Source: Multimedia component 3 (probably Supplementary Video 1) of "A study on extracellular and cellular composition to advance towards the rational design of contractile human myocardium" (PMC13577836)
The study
The authors build human engineered cardiac tissues from cardiomyocytes and cardiac fibroblasts derived from human induced pluripotent stem cells (line ESi007-A). Cells are cast in a hydrogel, fibrin or GelMA, within a melt-electrowritten polycaprolactone scaffold with hexagonal pores, cut with an 8 mm punch. They test how hydrogel and cell mixture affect the tissue.

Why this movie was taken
It belongs to the macroscopic videos of whole tissues in culture. If it is Video 1, it shows a fibrin tissue 2 weeks after casting, with cardiomyocytes and fibroblasts at 9:1 and a 35-layer scaffold; the GelMA counterpart or another tissue of the series cannot be excluded. The view is a single panel of what appears to be transmitted light, with no fluorescent marker described for these videos. No clock or scale bar is visible in the supplied frames; frame interval and scale are not stated.

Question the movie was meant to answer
Does the tissue move or change shape on its own, and if so, how strongly, how regularly and over how much of the construct?

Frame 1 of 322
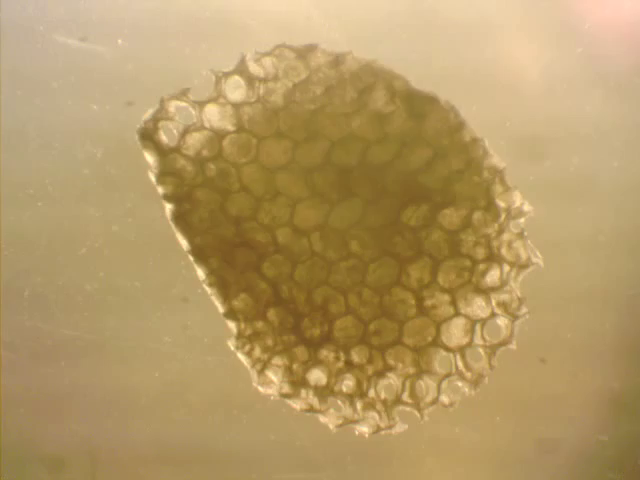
This is a millimetre-scale piece of engineered human heart muscle, in which stem cell-derived cardiomyocytes supply the force and cardiac fibroblasts remodel the hydrogel around them. In such tissues, pacemaker-like cardiomyocytes depolarise spontaneously, gap junctions pass the action potential on, and calcium release drives sarcomere shortening. The matrix carries that force to the polycaprolactone lattice, which resists and then springs back. The movie asks whether the cells are coupled and strong enough to deform the lattice unaided, how regularly, and over how much of the construct.

The tissue occupies most of the hexagonal pores: cells and matrix dim the transmitted light through the middle, while many rim pores are clear and probably hold little or no tissue. In some peripheral pores the material has a rounded inner boundary, consistent with cells compacting the gel and pulling it into a ring along the fibres.

The construct is no longer the round disc the punch should give. Its long straight side and the dark, smooth shoulder opposite suggest that the sheet has curled or folded, probably under sustained cell traction, although handling or a cut could also explain the straight side. Extra darkness there may therefore mean overlapping layers rather than more cells. One frame cannot show whether the tissue is relaxed or contracted.

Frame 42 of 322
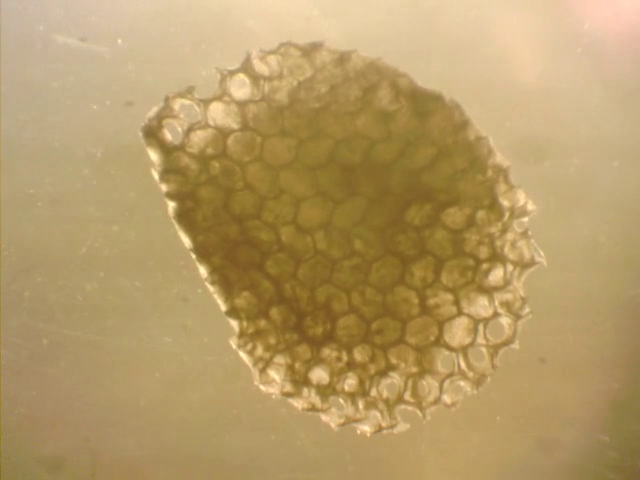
The cardiomyocytes contract together once, and the lattice visibly shortens under them. The tissue settles until about frame 4, as after an earlier beat, then creeps slowly until frame 31. At frame 32 the dark shoulder is pulled toward the straight side and held for a few frames, and the tissue has recoiled by frame 40. Frame 42 is therefore a resting frame. Scratches and debris on the dish keep their places, so the tissue moved rather than the camera or the dish.

The span from the straight side to the shoulder shortens by about 1.6%, and projected area by about 1.4%. The shoulder travels furthest while the straight side hardly moves. The flat middle is carried along with almost no change in span, so the visible shortening sits mostly in the curled margins. Cells pulling on a curved, unanchored sheet probably tighten its curl there, with gel and fibres springing back.

After recoil the whole sheet lies nearly one percent of its length further on, away from the straight side. Abrupt shortening, a short hold and full recoil already fit a heartbeat better than medium flow, which would mainly carry the sheet without deforming it. One contraction says nothing about regularity.

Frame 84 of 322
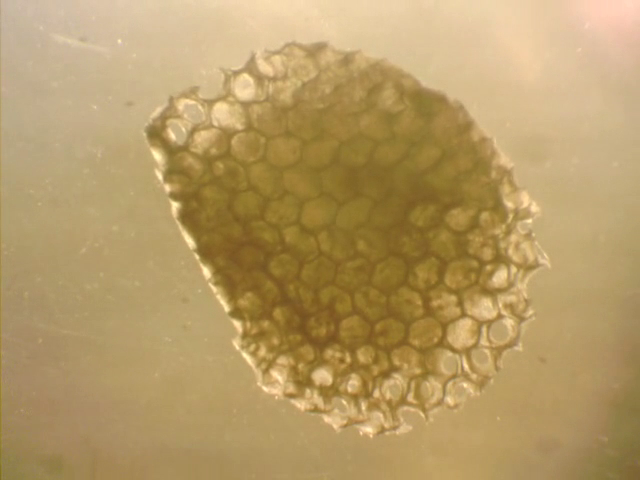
The tissue beats a second time, with nearly the same strength, which makes spontaneous contraction the leading explanation. Shortening begins at frame 64, is greatest around frames 66 to 70, and has recoiled by about frame 72, 32 frames after the previous recoil. The shoulder is again drawn toward the straight side, and the span between them shortens by about 1.5%. The same axis, depth and duration as before would be hard for a knock or moving medium to reproduce.

The displacement around frame 63 is something else: just before the beat the sheet slides away from the straight side by about half a percent of its length without shortening. The contraction then pulls most of it back, and recoil carries it forward again by frames 77 and 84. Reversible shortening is thus superimposed on net travel.

The pointed corner and the lowest rim move much less than the shoulder, and the span between those two stays the same, so shortening is strongly directional. A curled sheet would probably bend most easily across its curl. Two beats are too few to establish regularity.

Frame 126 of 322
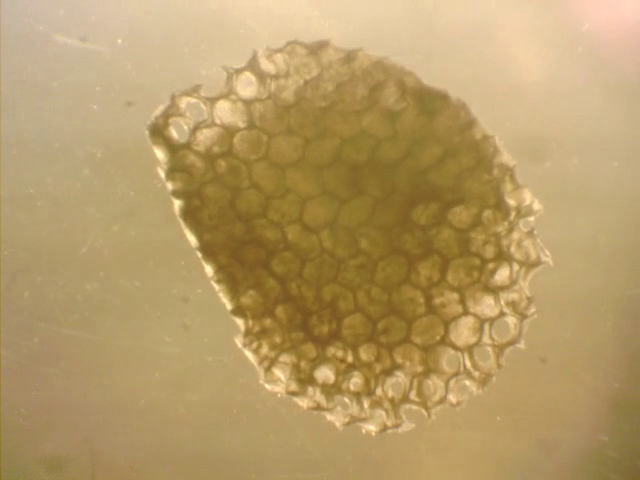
The cardiomyocytes contract twice here, so beating is now repeated and consistent. Contractions run from about frame 90 to 98 and from frame 112 to 120, each shortening the straight side to shoulder span by 1.5 to 1.6%, much like the earlier beats. The intervals between onsets shrink from 32 frames to 26 and then 22. The contractions themselves stay about 8 frames long, so the change is in the rest between beats.

The serrated rim moves substantially, the dark shoulder furthest, and the straight side and lowest rim least. Shortening reaches several percent in area beside the straight side and toward the shoulder, while the middle changes little. The cells probably flex the curled margins more than they compress the flat hexagons, although a flat view cannot separate bending from shortening in the plane.

Both beats recoil fully to the same resting span, so there is no slow compaction. Each leaves the sheet slightly further from the straight side, by roughly 0.7% of its length in total. Depth and direction that repeat this closely make medium movement an unlikely cause. The shrinking rest hints at an uneven pacemaker rhythm.

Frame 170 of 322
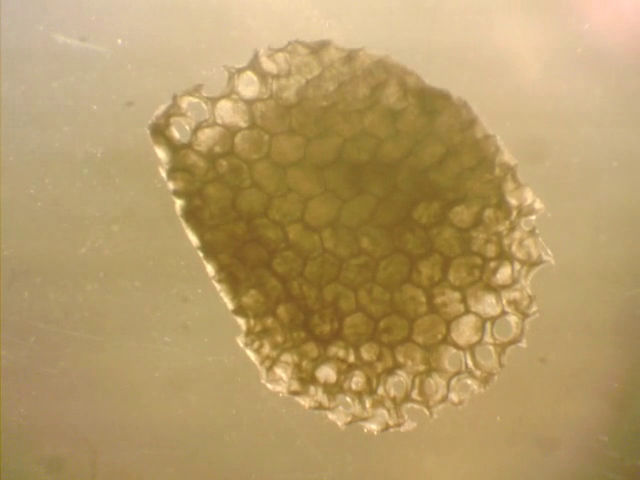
The tissue pauses longer before beating once more, so its rhythm is uneven even though its strength is not. It rests from about frame 126 to 147, nearly still, then contracts at frame 148, is shortest around frame 152, and has recoiled by frame 156. This onset comes 36 frames after the last one, following intervals of 26 and 22. The straight side to shoulder span shortens by about 1.5%, as before.

A long rest followed by a beat of full strength and normal duration argues that the delay lies in when the pacemaker fires, not in how the muscle contracts. Two competing pacemaker regions or intermittent conduction block could do this, but neither is visible here.

The dark shoulder again moves most and the straight side least, while the flat middle keeps its span. After recoil the sheet ends about 0.4% of its length further on and holds that position to frame 170. Its stillness through most of the rest shows that any steady flow past it must be weak.

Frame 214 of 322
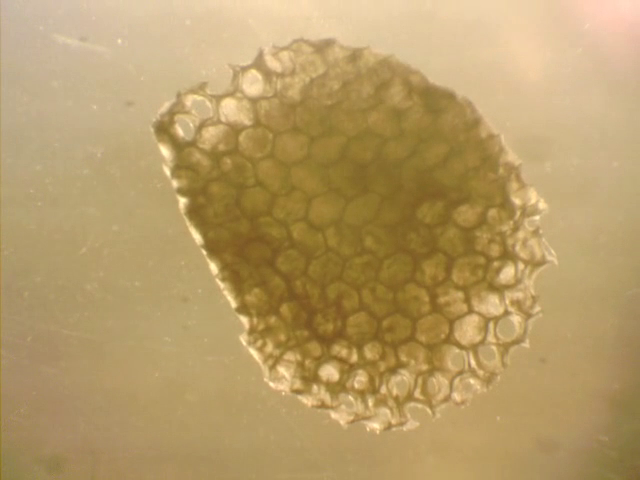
Two contractions follow in closer succession, as happened after the first long rest. They run from about frame 174 to 180 and from 196 to 204, with onset intervals of 26 and 22 frames after the 36-frame pause. The same order of one longer interval and two shorter ones was seen before, which suggests a patterned rhythm rather than random beats. Missing capture time is a poor explanation, because the contractions do not stretch or shrink in step with the intervals.

The first shortens the straight side to shoulder span by about 1.5%, the second by about 1.4%. The shoulder is pulled toward the straight side each time, and the lowest rim moves much less, so the pattern of deformation is preserved. A preserved pattern fits one coupled sheet contracting in the same way each beat.

Recoil after the second beat overshoots, so by frames 207 to 214 the sheet lies nearly one percent of its length further from the straight side than at frame 170. A relaxing margin may push the sheet along the dish, though loss of adhesion at one contact could also release it.

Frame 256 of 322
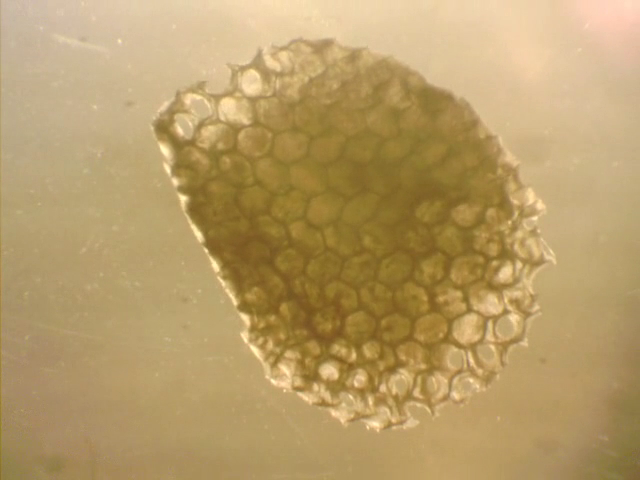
The tissue rests again, beats, and is caught in mid-contraction at the end. It lies nearly still from about frame 206 to 229, contracts from frame 230 to 238, and begins the next beat at about frame 252 to 254. The long interval of about 34 frames is followed by one of about 22 to 24, repeating the earlier order of a long rest and then a shorter one.

At frame 256 the straight side to shoulder span is about 1.3% shorter than at rest, compared with nearly 1.6% in the preceding beat, so this contraction is slightly weaker. The shorter filling of time between beats could leave less calcium ready for release, but equally early beats before it were not clearly weakened.

The shoulder and upper centre have moved toward the straight side, while the lowest rim and straight side have barely moved. That uneven displacement is contractile shortening and bending, not a tilt of a rigid plate. The flat middle still holds its span, so the stiff lattice there probably resists in-plane shortening while the curled margins give way.

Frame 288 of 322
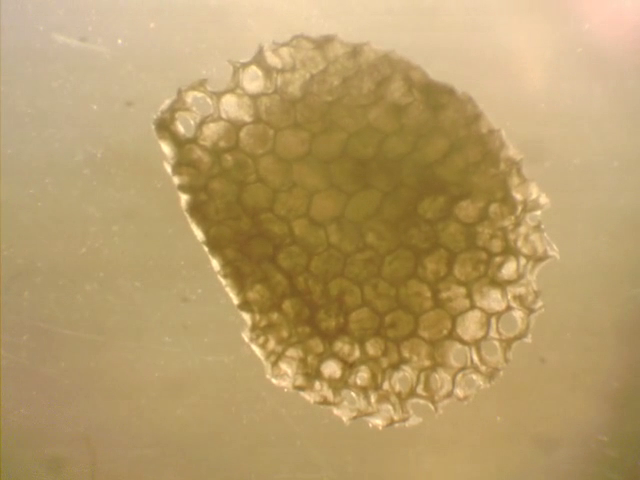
The tissue completes the beat it was in, relaxes, and contracts once more. It stays shortened until about frame 261 and has recoiled by frame 262, then contracts again from about frame 276 to 282 and is at rest by frame 288. The two beats begin about 22 to 24 frames apart, the second short interval in a row after a long one, so the order of one long and two short intervals has now appeared three times.

The later contraction reaches nearly its usual depth, about 1.5% between the straight side and the shoulder, but is over sooner than most. Relaxation is complete within one or two image updates, so elastic recoil of the gel and fibres is at least as quick as the contraction.

The serrated rim ends much further from its frame 256 position than the pointed corner does, because frame 256 was contracted and frame 288 is relaxed. The accompanying increase in span is recovery of resting length, not new stretching or tilt. Beneath it, the sheet has also advanced slightly away from the straight side and toward the upper rim.

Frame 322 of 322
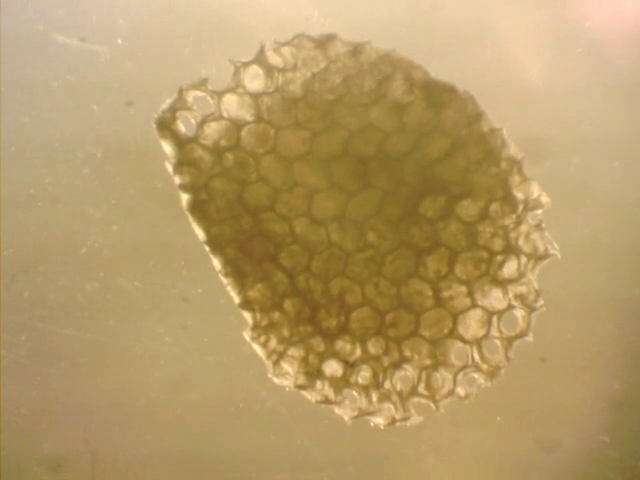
The tissue ends the movie with another beat at its usual strength. After a long rest it contracts at about frame 311, is shortest around frame 315, and has recoiled by frame 318, so frame 322 shows it relaxed. The straight side to shoulder span shortens by about 1.5%. The onset comes about 34 frames after the last, the long interval expected after two short ones.

The movie thus holds eleven contractions that begin within it, on average 28 frames apart, plus the tail of one at the start. Their depth varies little, from about 1.35 to 1.6%, while the intervals range from about 22 to 36 frames. The resting span stays within about 0.2%, so there is no progressive compaction, but the sheet has travelled about 4.5% of its length.

Coupled, spontaneously active cardiomyocytes are the most likely motor. They deform the construct as a unit in the same pattern each time while the dish marks stay still, which medium movement would not readily do. Whether every region contracts actively, or some are carried, would need a calcium or voltage signal. Without a clock the rate in beats per minute remains unknown.

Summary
In engineered heart muscle, cardiomyocytes that fire spontaneously pass action potentials through gap junctions and shorten. Fibroblast-remodelled matrix transmits the force to the polycaprolactone fibres, which resist and recoil. This construct stays curled or folded, with dense central pores and clearer rim pores.

The tissue beats eleven times, with contractions beginning near frames 32, 64, 90, 112, 148, 174, 196, 230, 254, 277 and 311. The tail of another ends by frame 4. In each, the dark shoulder is drawn toward the straight side, shortening that span by 1.35 to 1.6%. Most last about 6 to 8 frames and recoil fully.

Shortening is concentrated in the curled margins, while the flat middle keeps its span to within about 0.2%. The resting span is unchanged, so the tissue does not compact during the movie. The whole sheet nevertheless travels about 4.5% of its length away from the straight side while marks on the dish stay put.

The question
The construct moves and changes shape without visible prodding. Each beat reduces its projected area by roughly 1.2 to 1.5%, and the shoulder moves about one percent of the tissue's length. Strength is steady, but rhythm is not: intervals average 28 frames and range from about 22 to 36, with a long one usually followed by two shorter ones. Motion involves the whole construct within about one or two image updates, greatest at the shoulder and serrated rim, least at the straight side and lowest rim. The repeated deformation makes medium movement an unlikely cause. Which regions contract actively is still open, since neighbouring parts can be carried. Rate in beats per minute cannot be given without a clock.

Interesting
1. The rhythm repeats as long, short, short: 32, 26, 22, then 36, 26, 22, then 34, 24, about 23, then 34 frames. Two competing pacemaker regions, or conduction that fails intermittently, could produce this; in stem cell-derived cardiac spheroids, periodic forcing by a second oscillator gives several locking patterns (PMC12900431). A flat companion tissue in the same study beats more evenly. Confidence is high in the uneven intervals, low in the cause. Images update only every second frame, so intervals carry an error of about two frames. Calcium or voltage mapping at high speed, for longer, would locate the pacemakers.

2. The curl may act as a hinge that makes weak contraction visible. Area shrinks by about 3 to 5% beside the straight side, but by only about 1% or less in the middle; the flat companion shrinks by only about 0.3% overall per beat. In other work, hexagonal scaffolds withstand large elastic strains yet are stiffer than native heart tissue (PMC11442423), so bending may be the easier route. The tissues may also differ in force. Side-view imaging during beats, and the same tissue held flat, would separate bending from in-plane shortening. The curl itself could come from unequal traction or from handling; acute actomyosin inhibition would tell.

3. The sheet travels along its contraction axis, with the shoulder leading. It often jumps forward during recoil and creeps more slowly late in the rest between beats, so beating may ratchet it along the dish through uneven friction. Some creep and one forward slide occur between beats, so slow flow could add to it. Confidence is high in the travel, moderate in a link to beating. Suspended beads to report flow, and reversible block of contraction by blebbistatin, would separate them.

4. Several rim pores hold material with rounded openings inside the hexagons. Cells may be compacting the gel or lining the fibres under tension, although incomplete filling could look similar. Imaging from casting onward, with actin and collagen staining and a cell-free gel control, would test this.

